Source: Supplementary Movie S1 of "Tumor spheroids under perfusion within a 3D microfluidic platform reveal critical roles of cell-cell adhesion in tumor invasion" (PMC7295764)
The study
The authors embed small spheroids of human breast cells in a 3D type I collagen gel inside a microfluidic device, with or without a slow interstitial flow of medium (2.0 µm/s) through the gel, and test what the flow does to the spheroids and their cells.

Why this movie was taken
It is the no-flow control. The spheroid was made from a 1:1 mixture of MDA-MB-231 cells (metastatic breast tumor line, expressing EGFP, green) and MCF-10A cells (non-tumorigenic breast epithelial line, expressing a dTomato variant, red), cultured for 5 to 6 days, then set in 1.5 mg/mL collagen. Spheroids chosen for analysis started with MCF-10A cells in the core and MDA-MB-231 cells outside. Single panel, green and red fluorescence overlaid, middle plane of the spheroid, 10X objective on an inverted microscope with a CCD camera; yellow is where the colours overlap. One frame every 20 min for 36 h, starting about 2 h after the gel set. Field 420 × 420 µm; no printed clock or scale bar.

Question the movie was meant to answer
Without flow, how do the position, shape and arrangement of each of the two cell types change over time, if at all?

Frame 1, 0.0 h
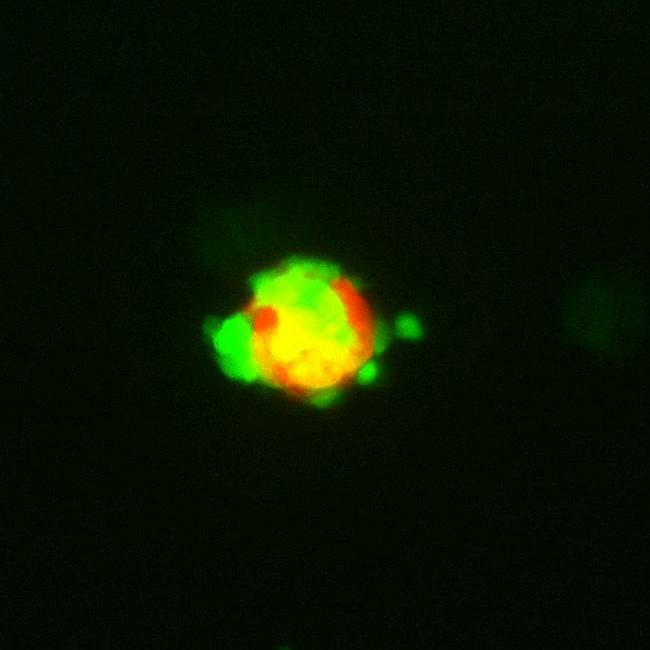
The spheroid combines two breast cell types that adhere very differently. In other work, MCF-10A cells hold together through E-cadherin junctions, while MDA-MB-231 cells largely lack E-cadherin, are mesenchymal and migrate readily through collagen. In mixed aggregates, that difference tends to sort the cohesive cells inward and leave the weakly adherent ones outside. Type I collagen then gives the outer cells a fibrous matrix to grip through integrins, pull on and invade, and it may also draw out the epithelial cells. With no interstitial flow, this movie asks what cell adhesion, contractility and motility do by themselves.

About 2 h after gelation, the spheroid is still compact, with a rounded body roughly 80 µm across. EGFP-expressing MDA-MB-231 cells sit as blunt clusters and single cells around a dTomato-expressing MCF-10A core, but the coat is uneven, and MCF-10A cells appear to reach the margin along one flank. The two signals overlap through much of the core, probably because widefield imaging adds light from MDA-MB-231 cells above and below, so this does not show fusion. One rounded MDA-MB-231 cell lies just off the surface; it may have been shed during embedding rather than invaded. No clear protrusions extend into the collagen, so invasion has probably barely begun.

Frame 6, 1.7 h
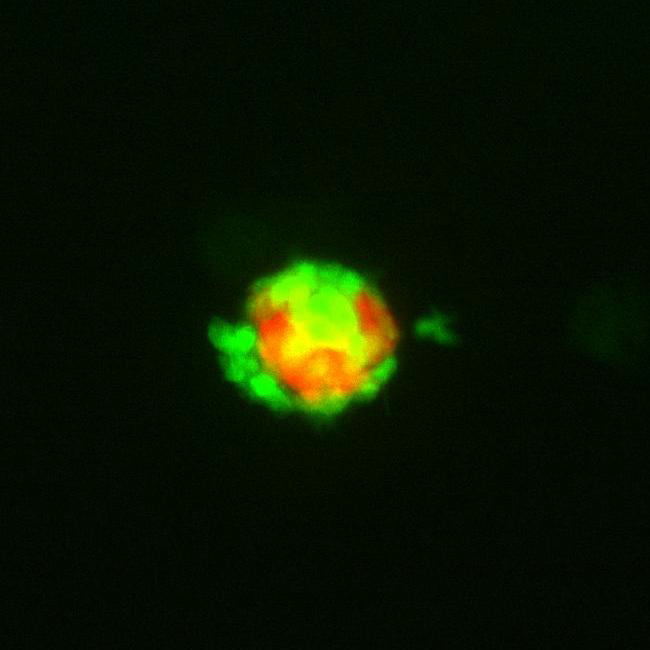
The MDA-MB-231 cells are beginning to engage the collagen, changing from rounded cells into spreading, motile ones. The detached cell shows this best: it was round at first, became angular within about 40 min, and by 1.7 h has several short arms. It is therefore alive and probably testing fibres with integrin-based, actin-driven protrusions. Its gap from the spheroid has not clearly widened, so this is a change of shape more than escape.

On the opposite flank, the blunt MDA-MB-231 cluster gradually loosens into distinguishable cells strung along the surface, as expected if their mutual adhesion is weak. Elsewhere the coat becomes more continuous, and the body widens to roughly 95 µm, too quickly for proliferation to be the likely cause. MCF-10A cells stay grouped and still reach the margin on one side. Their signal now dominates the lower core, probably because overlying MDA-MB-231 cells moved, although a focal shift could contribute.

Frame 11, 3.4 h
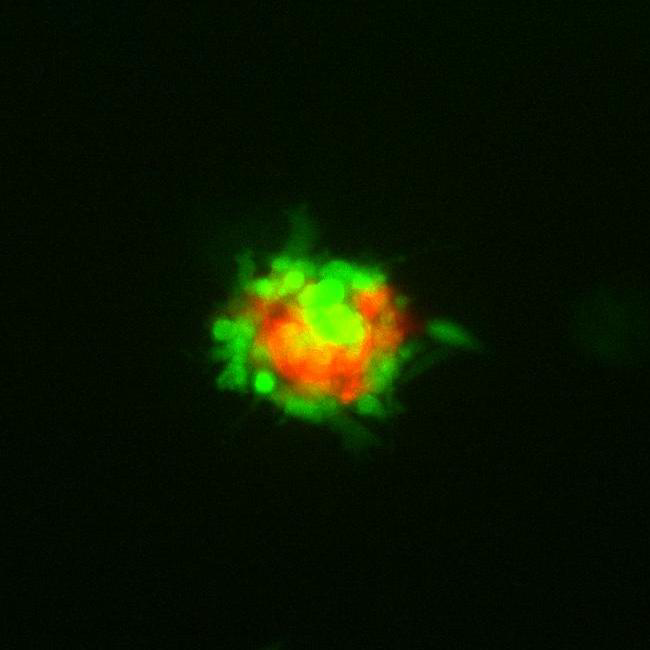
The MDA-MB-231 coat moves from spreading to early invasion, as outer cells push protrusions into the collagen at several sites. Broad, tapered extensions appear at opposite margins by 2.4 h and persist, the longer reaching roughly 35 µm by 3.4 h; a slender process emerges near the detached cell at about 3 h. A thinner process elsewhere extends and then largely fades, suggesting that cells probe fibres and keep only some contacts, although it could have left focus. Actin-driven growth with integrin attachment probably explains this speed. Most cell bodies remain at the spheroid, now as a looser, knobbly coat.

The detached cell becomes a spindle by 2.0 h, briefly puts out a side arm, then realigns pointing away from the spheroid. It has moved only slightly outward, so it is polarizing more than travelling.

MCF-10A cells remain grouped, but their outline roughens and a faint projection pushes past the exposed flank from 2.4 h. The core is therefore probably engaging matrix too where the coat is thin.

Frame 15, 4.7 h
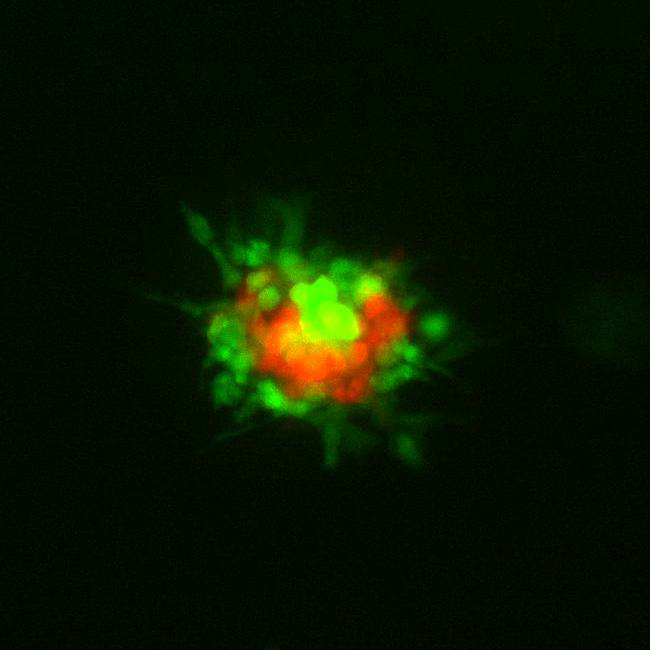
MDA-MB-231 invasion now moves from protrusion to cell-body translocation. On one flank, a short process grows into a thin extension about 55 µm long by 4.0–4.4 h; by 4.7 h a swelling, probably the cell body, lies near its tip with a narrow tail back to the spheroid. This fits mesenchymal migration, in which a cell anchors its front before actomyosin pulls the bulky nucleus through the fibres. On the opposite side, another coat cell moves roughly 35 µm outward, slowing after 4.4 h. New processes appear at several other sites, so invasion is multidirectional and needs no imposed flow.

Outward polarity is not stable, however: the detached spindle shortens, rounds by 4.4 h and shifts slightly inward. It may have released its front adhesions or be entering mitosis.

MCF-10A cells remain grouped, probably through cell–cell adhesion. Their earlier faint projection withdraws, so that contact was transient. A small dTomato patch beyond another edge at 4.7 h is too new to call invasion.

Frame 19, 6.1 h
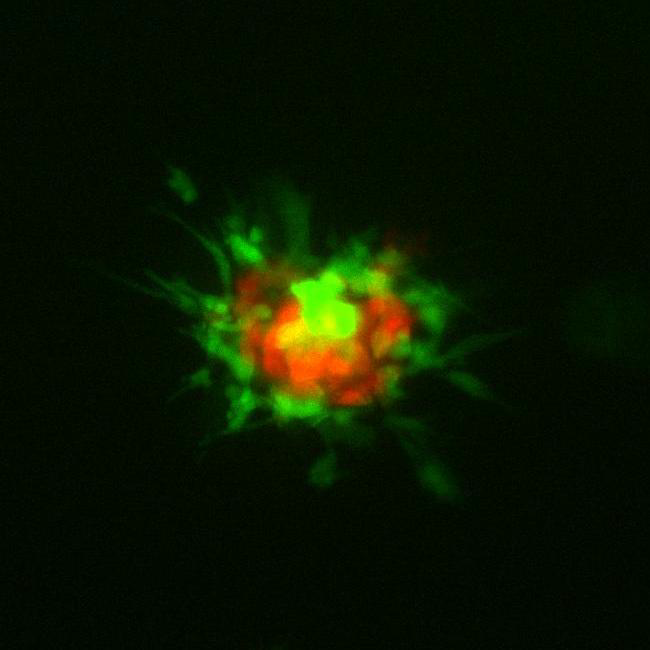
MDA-MB-231 invasion now progresses to single-cell escape. The leading cell creeps until about 5.4 h, then speeds up, ending roughly 30 µm farther out. Its tail is no longer visible, and by 6.1 h it has shortened, as expected when rear adhesions release and actomyosin pulls the back forward. A neighbour's long process follows a similar course, perhaps guided by aligned or loosened collagen. On the opposite side, one cell advances nearly as far while still trailing a faint tail, and a stalk resolves into a separate cell body. More coat cells elongate into outward spindles around the spheroid, so escape remains multidirectional without flow.

The earlier rounded cell re-elongates by 5.7 h without a clear division, favouring temporary loss of adhesion over mitosis, although crowding obscures its later fate.

The MCF-10A core keeps nearly the same extent while its neighbours leave, consistent with stronger cell–cell adhesion. The small dTomato patch beyond its edge persists and spreads slightly outward, so an MCF-10A cell may be protruding there, but it is too faint and blurred to be sure.

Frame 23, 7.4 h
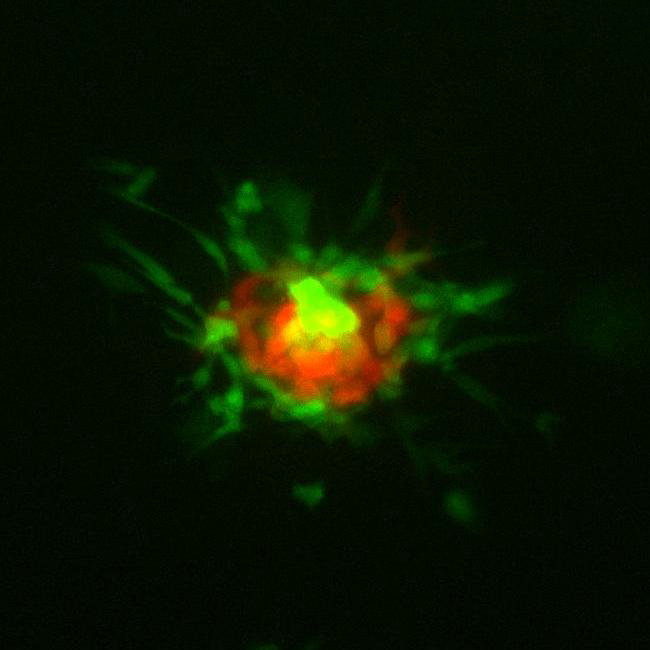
MDA-MB-231 escape continues, but migration now includes turning and pausing as well as outward travel. The leading cell extends a long process sideways by 6.7 h, and its body moves about 20 µm along the new direction before kinking. Behind it, a neighbour's process lengthens by roughly 30 µm. It starts near the leader's former tail but then runs alongside the leader's path, roughly 15 µm from it, so shared fibre alignment explains it at least as well as a track opened by the leader. On the opposite side, one cell stretches into a spindle, advances about 15 µm, then shortens into a multi-armed form after 7.1 h, as in a cell that has retracted its rear and is probing again. Some coat cells instead flatten along the core.

MCF-10A cells now protrude at two sites. The earlier patch resolves by 6.7–7.1 h into two dTomato prongs; one persists about 30 µm into the matrix, while the other shortens. An MDA-MB-231 process lies alongside, so the epithelial cell may be following it or probing independently. On the far flank a faint dTomato fan grows to about 20 µm. The rest of the core stays grouped, so this is local protrusion rather than dispersal.

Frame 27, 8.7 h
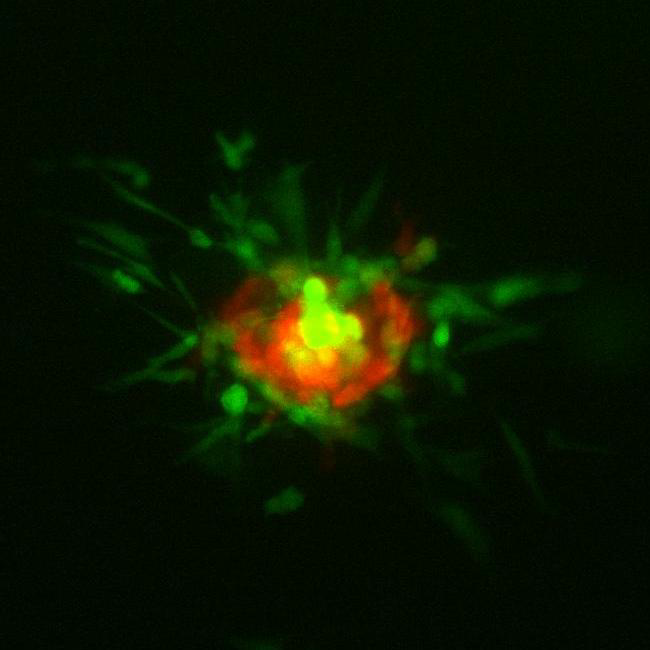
MDA-MB-231 departure is now thinning the coat, leaving more of the MCF-10A margin facing collagen. One departing cell forks into two prongs as it travels about 30 µm outward, as if probing competing routes through the fibres. On the opposite side, a spindle separates from the spheroid and its tail withdraws, while another cell sends a process roughly 40 µm farther, mostly after 8.4 h. The earlier leader also lengthens its process, but its body hardly moves, so protrusion and translocation remain uncoupled. A coat cell gradually rounds to about 18 µm by 8.7 h; mitotic rounding or loss of adhesion could explain this.

The MCF-10A core stays cohesive, but a dTomato-positive body now swells at the base of the persistent prong, which shortens by 8.7 h. This may be an epithelial cell body moving outward. Its rounded neighbour carries both signals, more likely overlap of the two cell types than fusion. Faint dTomato projections also appear at the opposite margin, too new to call escape.

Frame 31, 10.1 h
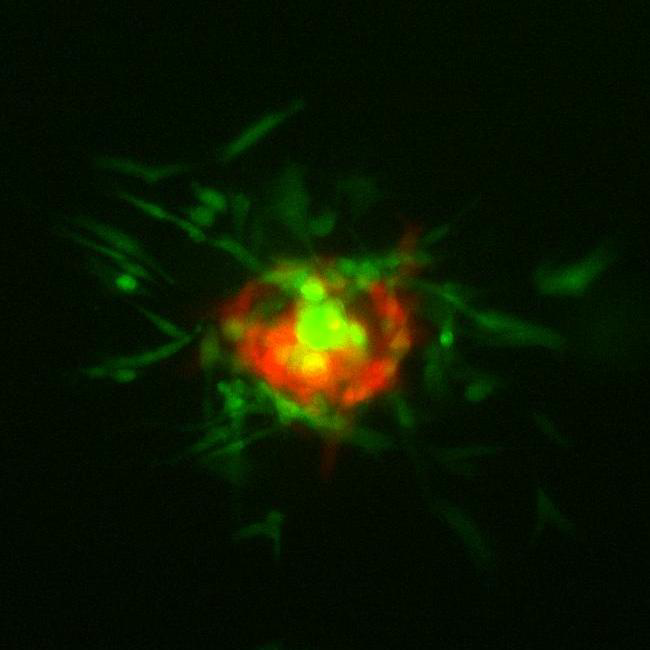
MDA-MB-231 cells now settle competing protrusions into single directions of travel. The forked cell pulls its body into one prong while the other thins and withdraws; by 10.1 h it is one straight spindle about 60 µm long, probably because adhesion and traction won on that side. On another flank, a leading cell moves roughly 40 µm into the process it had already extended, fastest before 9.4 h, while a follower elongates behind it. Dispersal is not simply outward: the early leader withdraws much of its forward process and grows one rearward. The rounded coat cell stays round until about 9.4 h, then becomes lobed; respreading, division or death could each explain this.

The MCF-10A core keeps its extent. Its two-signal neighbour separates into an EGFP cell and a dTomato body by 9.1–9.4 h, supporting overlap over fusion. That dTomato body elongates outward but stays close to the core, while another projection, elsewhere on the margin, persists and reaches about 30 µm. MCF-10A protrusion is therefore sustained at a few sites, without clear detachment.

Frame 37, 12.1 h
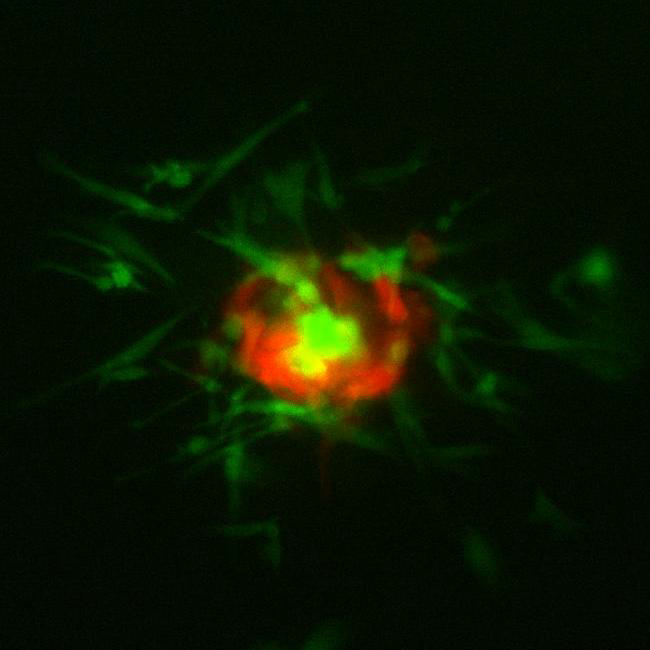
MDA-MB-231 cells continue to disperse, but the upper straight spindle shows that outward polarity is reversible. Its distal tip stays nearly fixed while it extends back toward the spheroid, mainly after 11.1 h, reaching about 110 µm. The front probably remains anchored while actin-driven growth builds a second leading edge. Nearby, two rounded cells elongate by 10.8 h, evidence that rounding here can end in respreading. On the flank beneath them, other spindles push processes roughly 40–50 µm farther into the collagen. On the opposite side, a distant cell rounds to about 25 µm by 11.8 h, leaving a thin curved tail; adhesion loss or mitosis could explain this.

The MCF-10A core still holds its extent. One dTomato projection shortens and rounds by 12.1 h into a body beside the core, with no clear detachment, while another thins and lengthens by about 15 µm. The bright EGFP centre also persists, so some MDA-MB-231 cells remain within, above or below the core.

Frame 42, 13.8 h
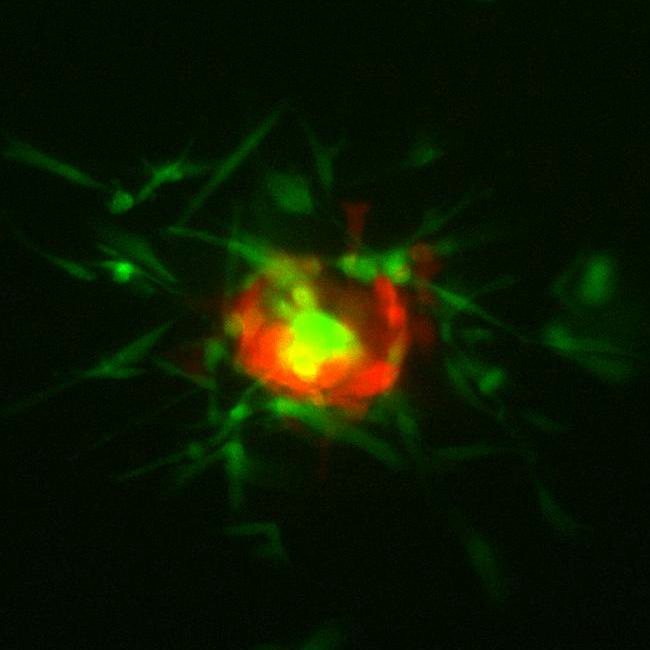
The MCF-10A core now sends out its clearest projection so far, at the margin toward the straight MDA-MB-231 spindle. A broad dTomato bulge at 12.4 h extends rapidly until about 13.1 h, then becomes a flared front on a narrow stalk, reaching roughly 35 µm into the collagen. A dTomato streak in the adjacent core fades meanwhile, so a cell body may be moving outward, although focus could contribute. The front probably spreads by actin-driven growth on collagen, while the stalk still appears tethered near the core. Elsewhere the thin dTomato projection shortens and dims, and the core otherwise holds together.

MDA-MB-231 cells keep redistributing. One distant spindle shifts about 30 µm outward, while a rounded body becomes distinct at its inner end by 13.1 h; this is probably a neighbour, though a retained rear or division is possible. The straight spindle finally withdraws its distal tip, but only by about 10 µm after 13.5 h, consistent with partial anchor release. The distant rounded cell becomes oval without clear division, favouring respreading.

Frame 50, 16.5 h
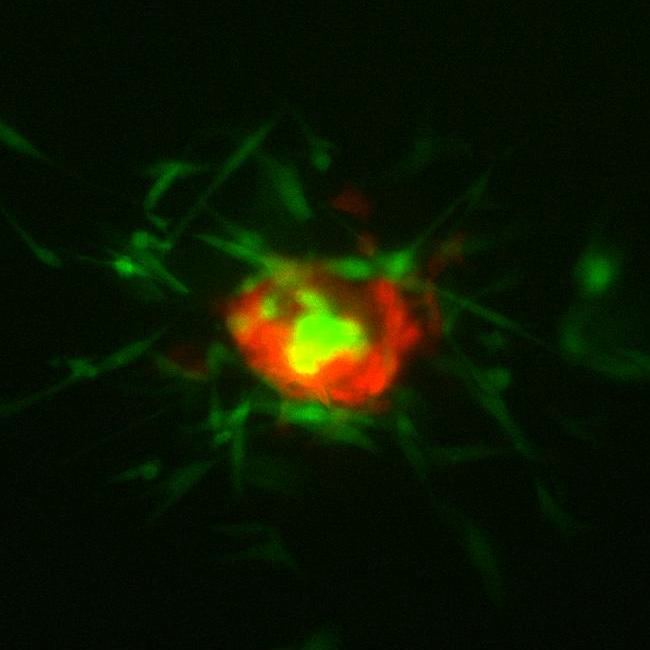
MCF-10A cells now appear to break away from the core at two sites. The stalk behind the flared front thins and is lost between 14.1 and 15.1 h, leaving an angular dTomato body about 25–30 µm from the margin. Its front advances only about 8 µm, so this is mainly rear release, probably by contractility and weakened cell–cell contact; a fine link could remain out of focus. A second dTomato body emerges behind it, perhaps a follower or the remnant of the broken stalk. On another flank, an older faint projection moves outward and its link to the core fades between about 14 and 16 h, leaving a dim patch roughly 30 µm out. Another dTomato projection nearer the first lengthens outward, while the thin one beneath the core withdraws. Most of the core stays cohesive, though its flanks bulge slightly outward.

MDA-MB-231 cells keep dispersing individually. The distant spindle travels another 20 µm or so, but the rounded body behind it moves back toward the spheroid and elongates, favouring a neighbour over a retained rear. A linked strand beneath the core breaks into separate cells, while another rounded cell elongates into a spindle.

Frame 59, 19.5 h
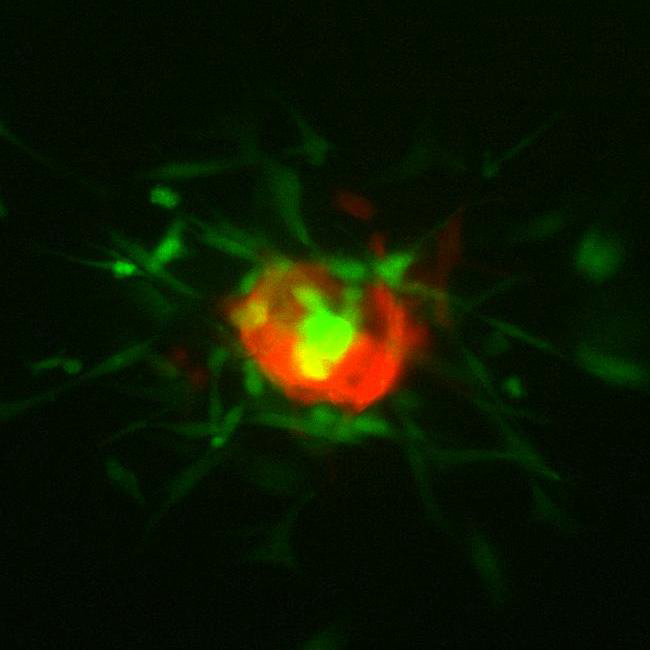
Escape of the two cell types now diverges: MDA-MB-231 cells keep travelling and reorienting, while the MCF-10A cell that broke away stalls. That dTomato body stays separated but barely moves and contracts into a short rod, perhaps because it grips collagen poorly or lacks neighbours. Nearby, the other projection draws out into a tapered spindle after 18.2 h, so protrusion continues there. On the opposite side, a faint patch resolves into two small bodies; division, fragmentation or a focal shift could explain this. The core remains cohesive and somewhat rounder, while its EGFP-positive centre narrows, suggesting that MDA-MB-231 cells inside are rearranging.

The long straight MDA-MB-231 spindle withdraws its distal end, mainly after 17.5 h, collapsing into a blunt body at its inner end. Its earlier backward extension thus became a true reversal, probably by rear contraction. Elsewhere, one cell rounds by 18.2 h and re-elongates in a new direction, and another rounds after 18.5 h. Several others advance, and two distant spindles are leaving the field.

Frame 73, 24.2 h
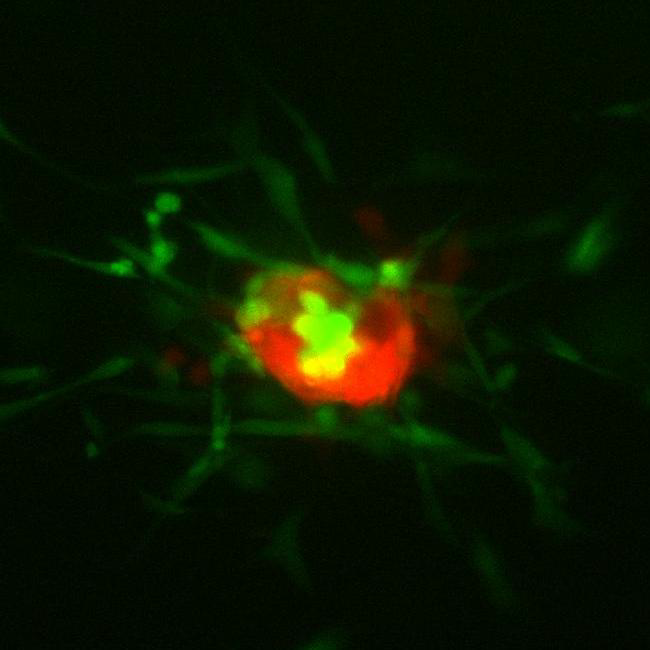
MCF-10A cells on one flank now begin to spread into the collagen as a broad sheet, while the rest of the core stays compact. The tapered dTomato projection there shortens and dims, but from about 20 h faint dTomato fills the space between it and the core. By 24.2 h this front reaches roughly 30 µm from the bright core margin, up from about 24 µm. Several cells probably advance side by side while keeping contact with each other, although one flat cell or cells out of focus could look similar. The body that broke away drifts roughly 10–15 µm, partly back toward the core, and the two small bodies on the opposite flank stay separate and barely move.

Inside the core, the EGFP-positive centre develops rounder lobes, mostly after 22.5 h. MDA-MB-231 cells enclosed there are probably rounding or rearranging, although cells above or below could contribute.

One distant MDA-MB-231 spindle follows its own process outward by roughly 85 µm, slowing after 22.5 h. The large distant rounded cell elongates almost in place, supporting respreading. Another rounded cell becomes lobed, rounds again, then has a smaller body beside it at 24.2 h; division, fragmentation or a neighbour's protrusion could explain this.

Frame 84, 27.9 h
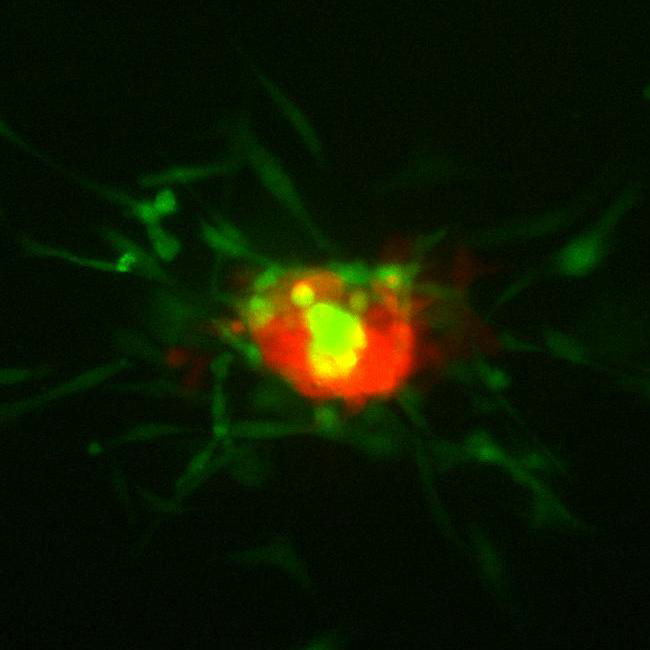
MCF-10A cells advance together on one flank, the movie's strongest epithelial invasion so far. The dim dTomato sheet widens from about 30 to nearly 50 µm beyond the bright core margin and draws to an angular point, remaining continuous with the core. This resembles collective spreading, probably with cell–cell contacts kept while the front cells grip collagen, though cell borders are not visible. The body that broke away drifts roughly 20–25 µm back toward the core until it meets the margin beside the sheet, so this escape is reversible. Elsewhere the lower edge puts out short spikes. On the opposite flank, where two dTomato bodies remain apart, another about 8 µm wide separates beside an EGFP process, perhaps a fragment or an extruded cell.

The MDA-MB-231 cells enclosed in the core are also separating. The upper EGFP lobe narrows into a thin strand at 26.6 h, and by 27.3 h a rounded body about 15 µm wide lies apart from the central cluster. A cell probably squeezed between neighbours, though division, shedding or movement in depth could look similar.

Outside, one MDA-MB-231 cell advances about 35 µm, while the large distant cell becomes a teardrop with a long outward process. The smaller body noted at 24.2 h enlarges and joins a long process, favouring a living cell over a fragment.

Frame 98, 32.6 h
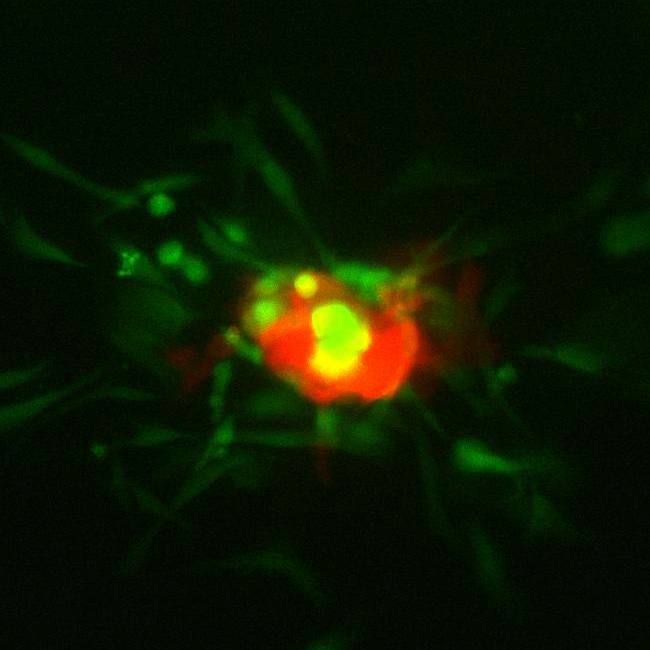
MDA-MB-231 cells now show the movie's clearest evidence of division outside the spheroid. One of the clustered cells rounds into a single bright body by 30.3 h, splits into two by 31.0 h, and by 32.6 h two similar round bodies lie about 19 µm apart, as expected of mitotic daughters. Its rounded neighbour stays single. Nearby, a spindle separates from a granular body that then breaks into puncta, probably dying cell material. Migration continues: the large distant cell moves about 30 µm farther out and loses its teardrop shape.

An MCF-10A cell at the margin, probably the one that returned, may also divide. Its dTomato body rounds by 29.6 h and is replaced by smaller bodies at 30.3 h; these then blur into a broad dim area beside the core, as if respreading, though fragmentation or a depth change remains possible. This area adjoins the MCF-10A sheet, so most of that flank is now fringed by spread cells. The sheet's farthest edge holds at about 45–50 µm, so it widens rather than advances. One lower spike grows into a projection reaching about 50 µm past the core, alongside an MDA-MB-231 cell. The small dTomato body on the opposite flank comes to overlap an EGFP tip, perhaps through engulfment. The bright core stays cohesive, with the EGFP-positive cells still enclosed.

